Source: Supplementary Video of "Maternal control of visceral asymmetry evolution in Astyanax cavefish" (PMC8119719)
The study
The authors compare the left-right placement of the heart, liver and pancreas in surface-dwelling and cave-dwelling forms of one species, and examine the genes and crosses that might bear on it. In vertebrate embryos the heart tube forms along the midline, jogs to one side and then loops.

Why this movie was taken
It illustrates heart looping in living larvae, which the authors also scored by eye to sort larvae into groups. The methods describe cavefish larvae (Pachón cave origin) at 3 days post-fertilization, mounted in 1.5% low melting point agarose and filmed with a Leica M205 stereomicroscope and colour camera. No stain or fluorescent marker is described for the video. Two panels, facing opposite ways, carry the authors' labels "Right Looped" (D-looped) and "Left Looped" (L-looped). No clock or scale bar is visible in the frames supplied; frame interval and playback speed are not stated. It is unsure whether the view changes mid-film.

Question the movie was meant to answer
What can be seen of the heart's form and movement in each living larva, and how do the two panels compare?

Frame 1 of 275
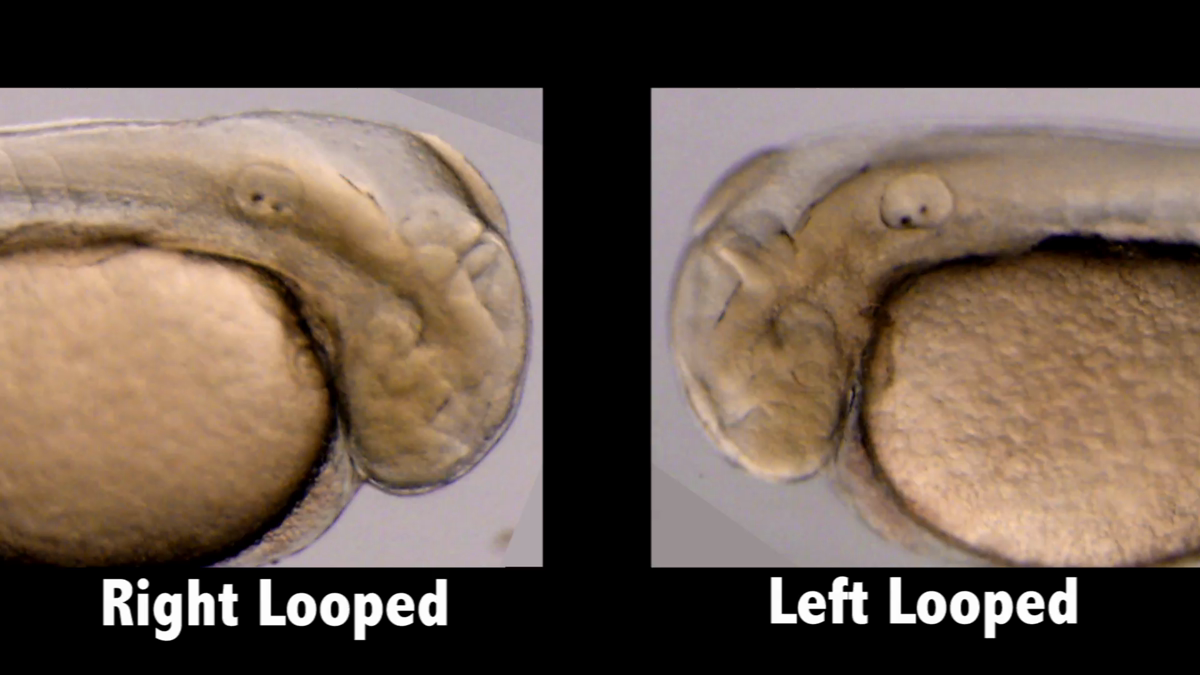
Each panel shows the front of a living cavefish larva, where the heart works in the narrow space between head and yolk. In fish embryos generally, the tube's venous end becomes the atrium and its arterial end the ventricle. An early left-sided Nodal signal biases the tube's jog, and looping then sets the chambers side by side, the ventricle normally toward the right (D-loop; in zebrafish, PMC8354640). Blood returning across the yolk enters the atrium, passes to the ventricle and leaves through the outflow tract toward the gill arches. The comparison asks whether a heart looped the other way (L-loop) has a recognisable form and still beats.

The tissue is nearly pigment-free and transparent, with otoliths visible in each ear vesicle, so natural contrast alone can reveal the heart. The head still bends over a large yolk, which therefore feeds the larva and crowds the heart. Part of each heart probably already shows at the front margin of the yolk, as a small ring in the right-looped larva and a brownish, rounded pouch in the left-looped one. In the right-looped larva, granular material, probably blood cells, lies between the yolk and the thin ventral body wall; a fainter strip occupies the same place in its partner. Neither heart's atrium and ventricle can be told apart, and one still frame cannot show beating. Assuming the panels are not mirrored, we see the first larva's right flank and the second's left, so looping direction rests on the labels for now.

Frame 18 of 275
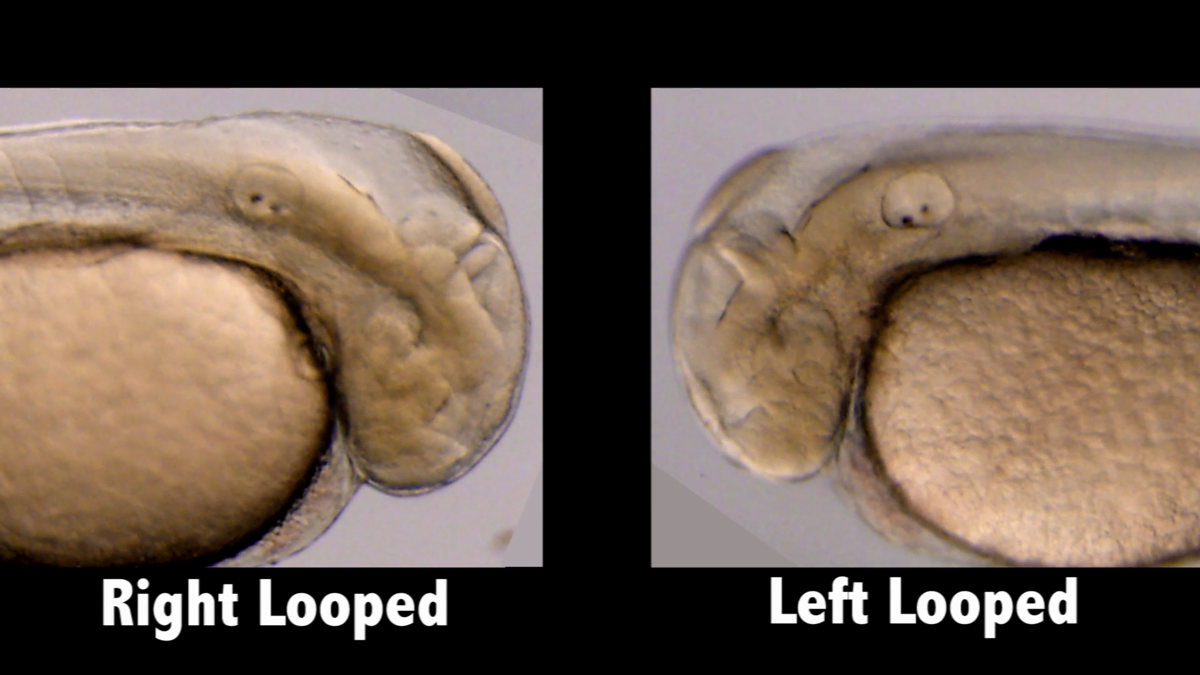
Both hearts are probably beating. In the right-looped larva, a small, rounded, thin-walled structure squeezed between the front of the yolk and the back of the head changes shape while the ear, brain and body outline stay still, so a local contraction fits better than a body twitch. Its outline starts as a ring, enlarges over about 12 frames, collapses to a stub near frame 14, and begins to reopen by the end. That is what a chamber slowly filling and then quickly emptying would do as its muscle wall shortens, although a chamber swinging in and out of focus could add to it. With one collapse there is no cycle length yet, and the direction of flow is not visible.

If this is the right flank, a D-loop would put the ventricle nearest us, but I cannot identify the chamber by form. The granules under the yolk also rearrange, as blood cells carried by flow would. In the left-looped larva, the brownish pouch lies over the front of the yolk through frame 16 and then withdraws within about two frames, leaving the yolk surface bare. A chamber emptying or pulling away there would explain this, so this heart too is active.

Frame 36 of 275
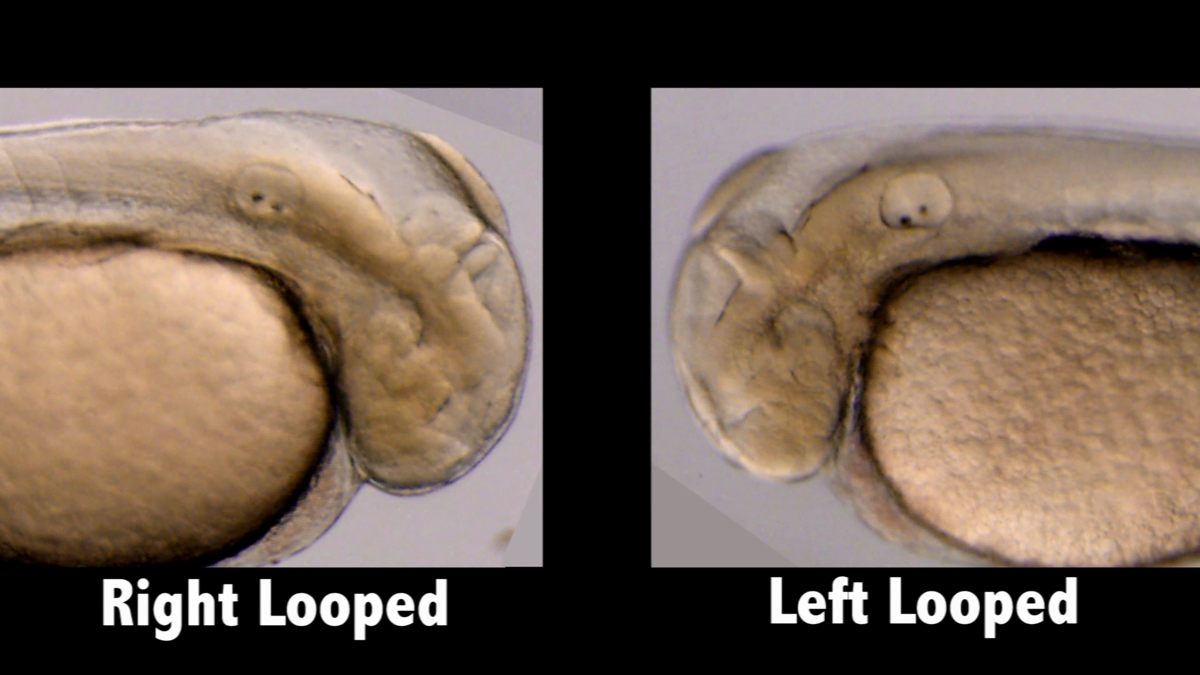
The right-looped heart fills out and empties again in the same spot, which strengthens the case for a repeating beat rather than a single shift. The thin wall opens from a stub into a small ring and then a broader loop with a shaded strip beside it, and by the end has almost vanished into the dark yolk margin. This second collapse, near frame 33, follows the first by about 19 frames. The ear and brain hold still throughout, so the movement belongs to the heart region. Cardiac muscle shortening around a blood-filled chamber, then relaxing, probably drives it.

Tissue just on the head side of that margin darkens and shows curved outlines after each of the two collapses, and fades as the chamber refills. It could be the neighbouring chamber or the outflow end filling as this one empties, though a small tilt of the whole heart would look similar.

The left-looped larva's pouch stays withdrawn for the whole interval. Only a thin, slanting fold near its dorsal end remains against the yolk, so this heart stays in one phase while its partner completes a beat.

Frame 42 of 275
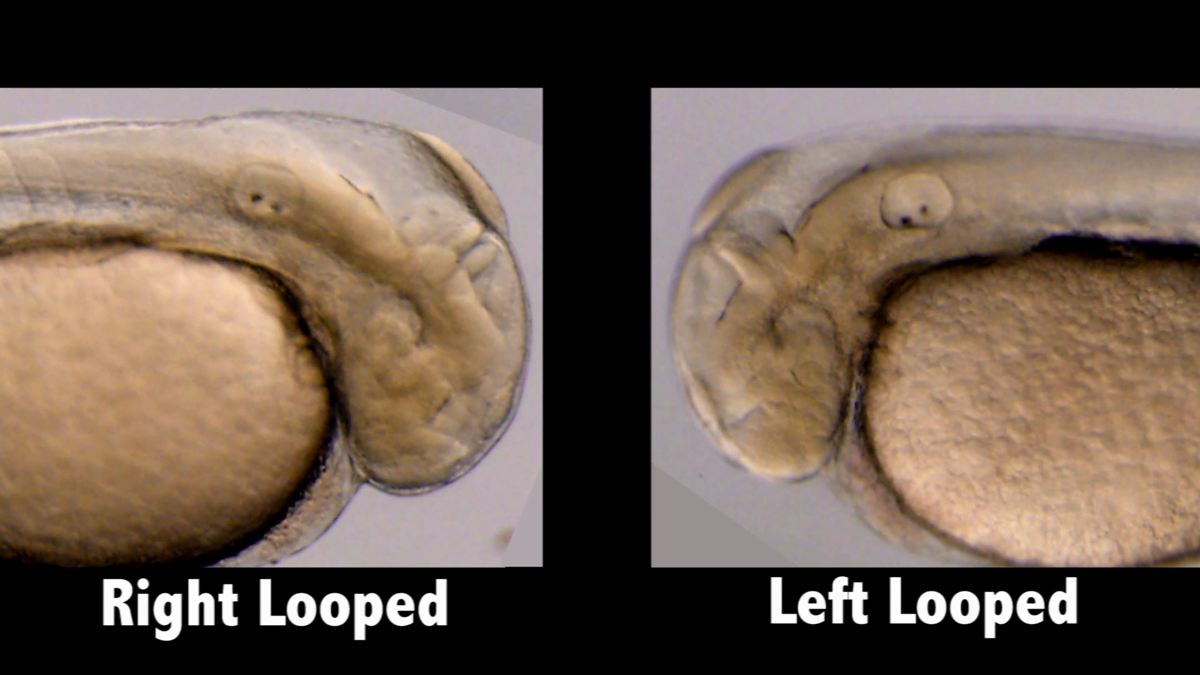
The right-looped heart appears to be in one filling phase, and these consecutive frames show it growing by small steps. From a faint trace at the front margin of the yolk, the thin wall emerges, becomes a small ring, and then rounds out into a larger loop over the yolk. No collapse interrupts the growth, so this is probably relaxed muscle being stretched by incoming blood. Being pushed or rotated into view by contraction of a neighbouring chamber would look similar. With filling spread over at least six frames, the larger jumps in earlier samples fit different phases of a beat, though the frame interval is unknown and no rate follows.

The granules in the space beneath the yolk rearrange during the same frames, consistent with moving blood cells, but I cannot trace any into the chamber. Whether this is atrium or ventricle remains open.

The left-looped larva shows no clear wall movement over the same interval.

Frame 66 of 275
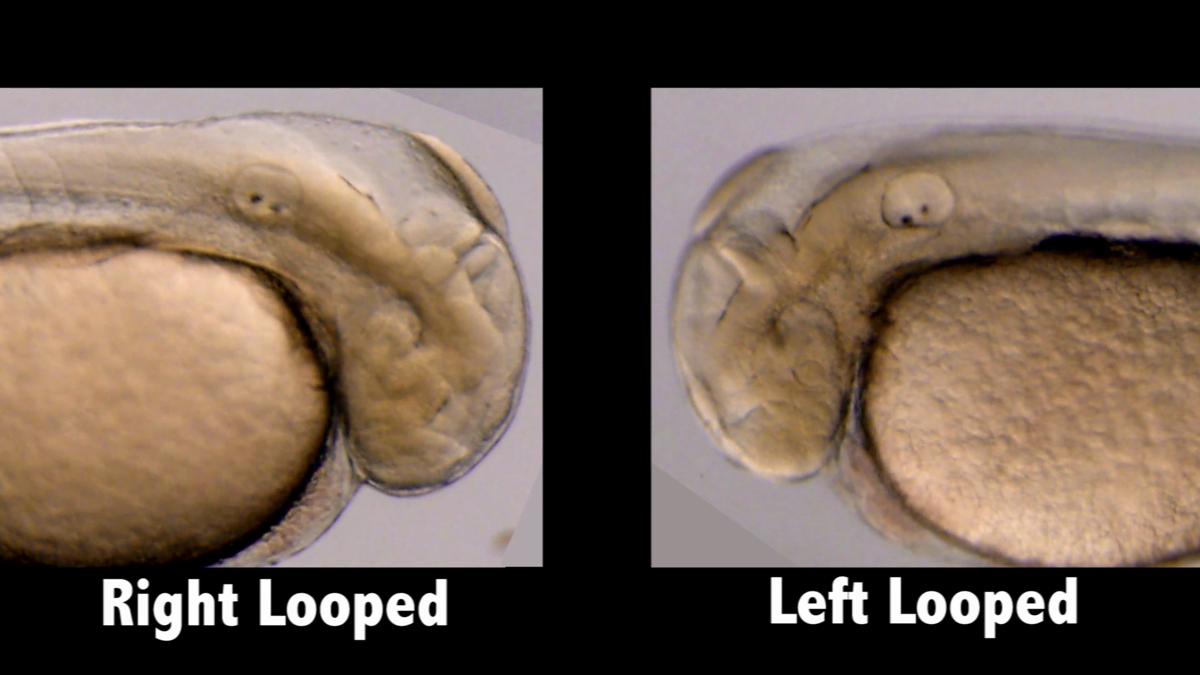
The right-looped heart is now seen to beat repeatedly: its visible chamber fills and empties twice. The thin wall reaches a wide loop over the front of the yolk, collapses near frame 50 to a short stub that nearly vanishes, then returns as a ring, widens again and collapses once more near frame 63. Successive collapses are now about 19, 17 and 14 frames apart, so the beat recurs, as a pacemaker would drive it, but not at one fixed spacing of frames. The loop disappears within two to four frames but takes at least twice that to regrow, as expected if active contraction empties the chamber faster than returning blood refills it. The chamber swinging out of view could exaggerate that difference, and it still cannot be named atrium or ventricle.

The left-looped heart moves clearly too. A fold at the dorsal end of the yolk margin darkens, the brownish pouch swells out over the yolk from about frame 51, is fullest near frame 55, thins to a pale dome and is gone by frame 65. This is the pouch that was present at the start, so the same chamber has probably gone through a full cycle while its partner beat two to three times.

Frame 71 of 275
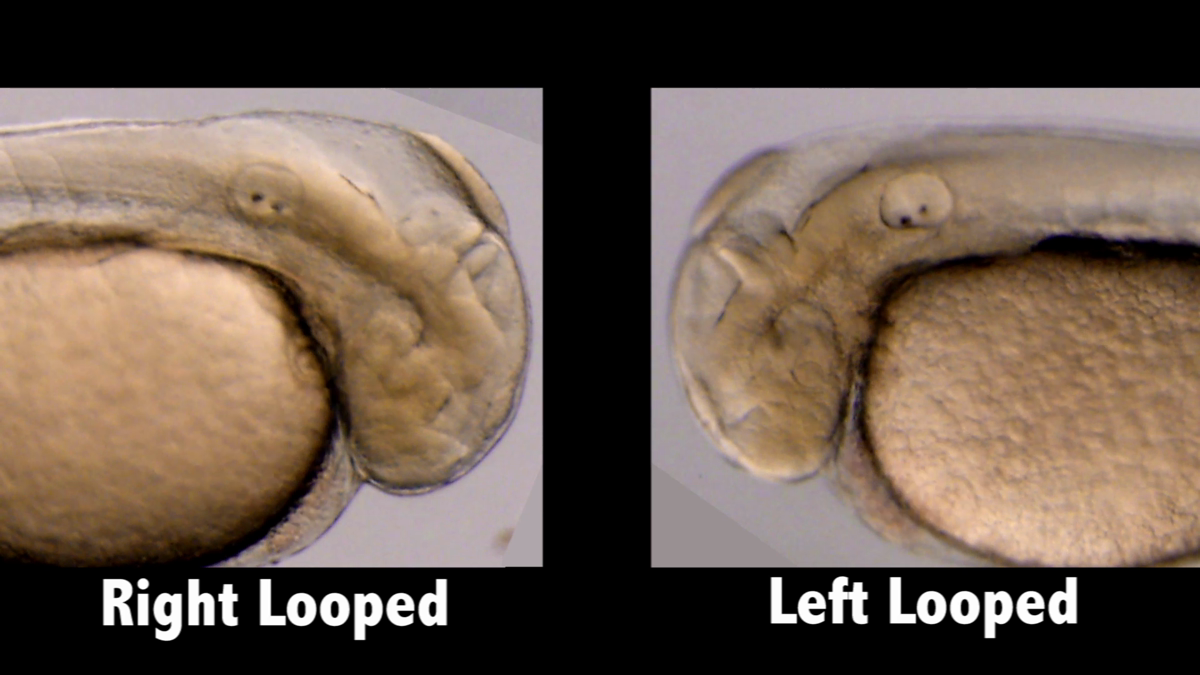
The right-looped heart starts another filling phase. From a short stub at the front margin of the yolk, the chamber wall first curves outward, then opens into a small rounded loop that extends over the yolk and slightly toward the back. The early change is slight, and most of the rounding comes in the last two frames. Relaxed cardiac muscle being stretched by returning blood would probably produce this, though a neighbouring chamber pushing it into view remains possible.

This refilling comes about 30 frames after the similar one that began near frame 36, with one full beat in between, so the order of shapes repeats closely even though the beats have not been equally long. The granules beneath the yolk keep shifting, without a traceable path to the heart.

The left-looped larva's pouch has just withdrawn and stays away, with only slight shading returning near the dorsal fold. This is the phase in which its heart shows least at the yolk.

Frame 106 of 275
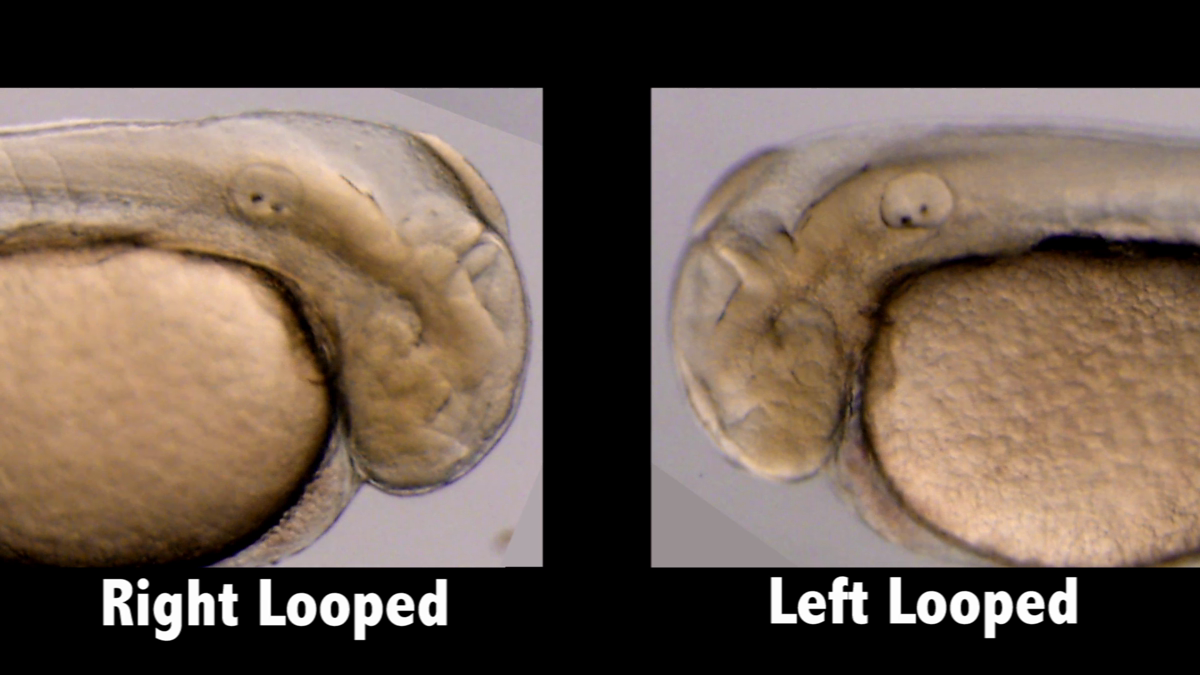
The right-looped heart keeps cycling, emptying three times in this stretch. From a small rounded loop the chamber fills wide and collapses near frame 75, refills and collapses near frame 87, then grows by steps into the fullest, clearest ring and collapses to a stub near frame 103. The spacing is about 12, 12 and 16 frames, shorter than the 19 and 17 of the first beats. Each collapse takes about two frames and each refilling several times longer, again probably because contracting muscle expels blood quickly. The curved outlines on the head side of the margin return after each collapse. The chamber's identity is still open.

The left-looped heart cycles as well, more slowly. Its pouch is over the yolk from about frame 74 to 82, withdraws near frame 83, and swells out again from about frame 93, still present at the end. The dorsal fold darkens before the pouch returns, so the sequence of shapes repeats. The interval between withdrawals has shortened here just as the right-looped beat has. Two separate hearts would hardly change pace together, so uneven playback probably explains much of the variation.

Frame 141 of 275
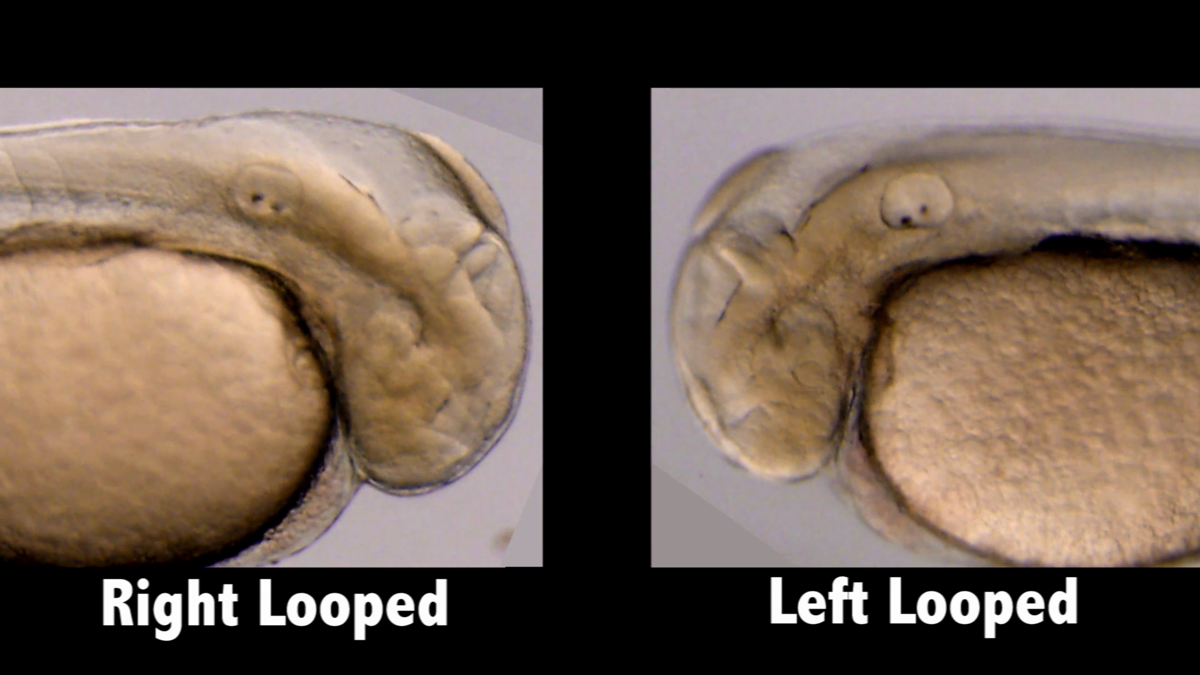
The right-looped heart completes one beat and fills for another before the footage starts over. From a short stub at the front margin of the yolk, the chamber opens into a small ring, enlarges into a longer loop reaching farther ventrally and collapses near frame 119, about 16 frames after the collapse before. It then refills through stub, ring and full loop by frame 138. Emptying again takes about two frames and filling ten or more, as expected if muscle contraction expels blood faster than venous return replaces it.

The left-looped larva's pouch withdraws near frame 109. The yolk surface stays bare while the dorsal fold slowly darkens into an arch, the step that comes before each return of the pouch. Its three withdrawals since frame 17 average about 31 frames apart against about 15 for its partner's collapses, so the pouch cycles roughly once for every two right-looped beats. That compares the hearts only if both panels were recorded and played at the same speed.

At frame 139 both hearts and the drifting blood cells return to their opening arrangement. The small ring and the pouch at the end are therefore the opening ones again, not new filling.

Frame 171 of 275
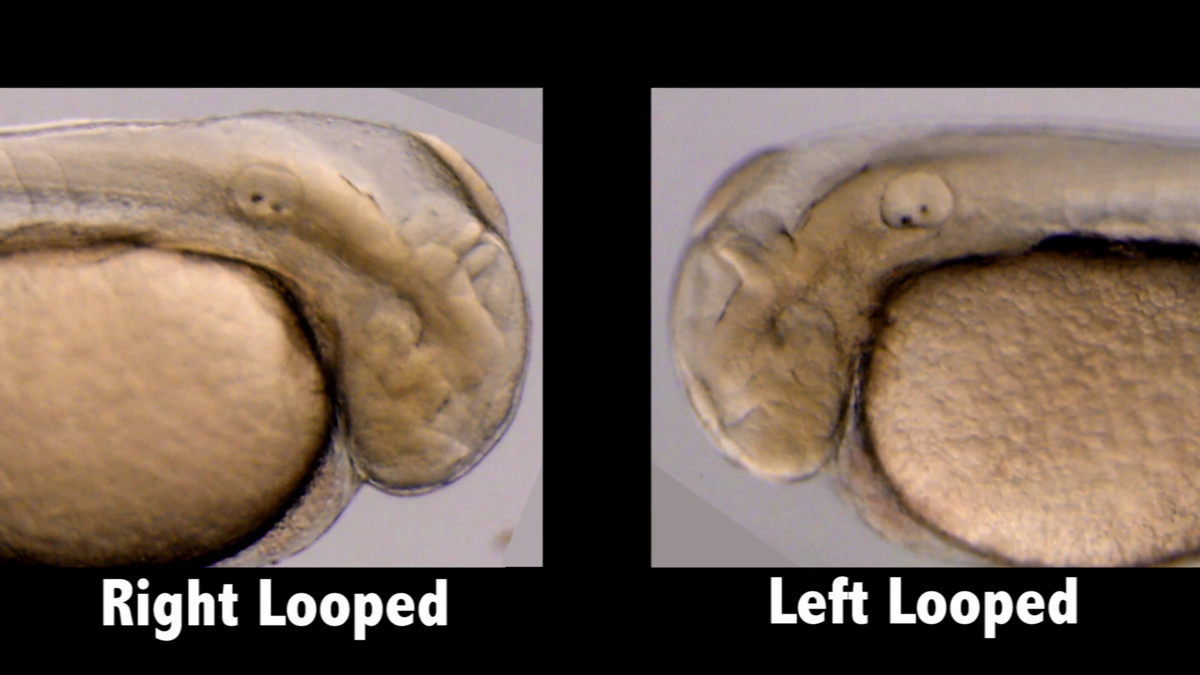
The right-looped heart repeats its opening beats, because this part of the footage replays frames 3 to 33; nothing here counts as a further beat. The small chamber widens into a clear ring over the front of the yolk, empties to a stub within about three frames near frame 151, then refills through a small ring into a broad loop over about 15 frames before collapsing again near frame 170. The 19 frames between these collapses make it the longest clear cycle in the footage. The fast collapse fits muscle contraction, and the slow regrowth fits venous filling. Each collapse is followed by darkening and curved outlines on the head side of the yolk margin, possibly a neighbouring chamber filling.

The left-looped larva's brownish pouch persists through about frame 154, then disappears within two frames and stays away to the end. A chamber withdrawing from the yolk probably explains this, on a longer cycle than its partner's, unless the two panels differ in playback speed.

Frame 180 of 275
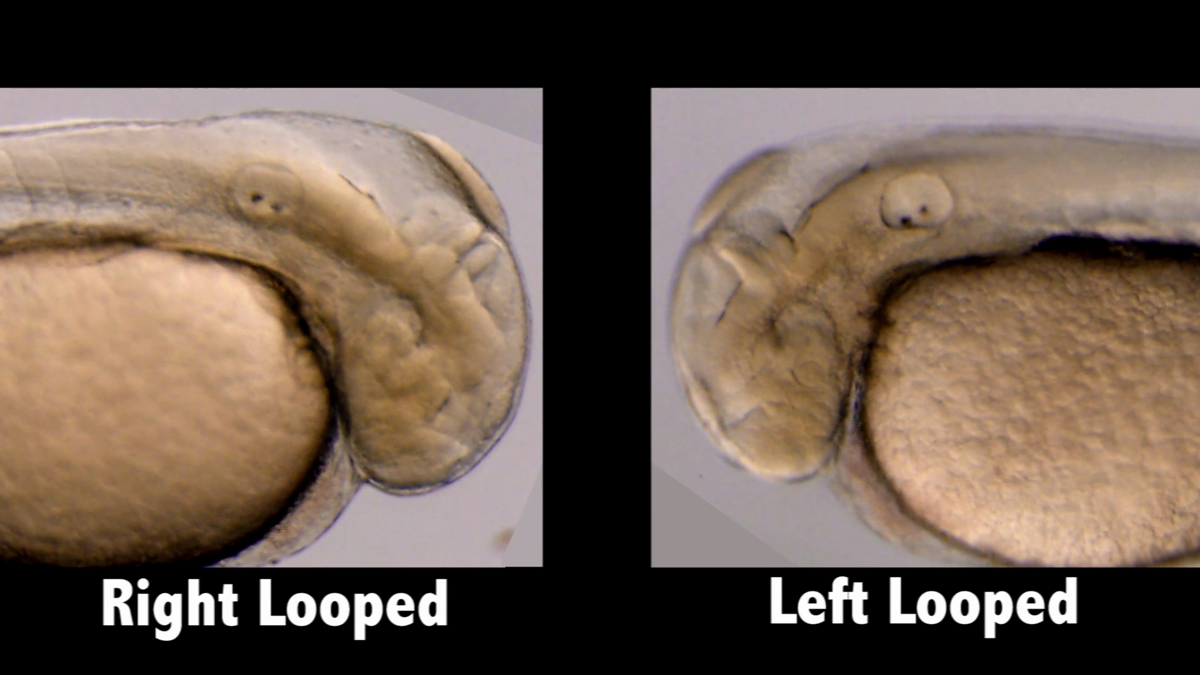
The right-looped heart finishes emptying and begins another filling phase, the same one shown at frames 33 to 42. A faint trace of its wide loop is still visible over the yolk at first. Only a stub then remains at the front margin, and the chamber stays nearly out of sight for a few frames before a small ring opens and enlarges step by step. Spent muscle relaxing and then being stretched by returning blood would probably produce this short pause and gradual regrowth.

While the chamber is smallest, curved outlines stand out just on the head side of the yolk margin. They have darkened after every collapse so far, while tissue elsewhere in the head and yolk shows no such rhythm. That supports a neighbouring part of the heart moving in step with this chamber, probably filling as it empties, although a tilt of the whole heart could do the same.

The left-looped larva's pouch stays absent. It has now been missing for about 25 frames, longer than its partner's full cycle, so its cycle plays out more slowly in this footage.

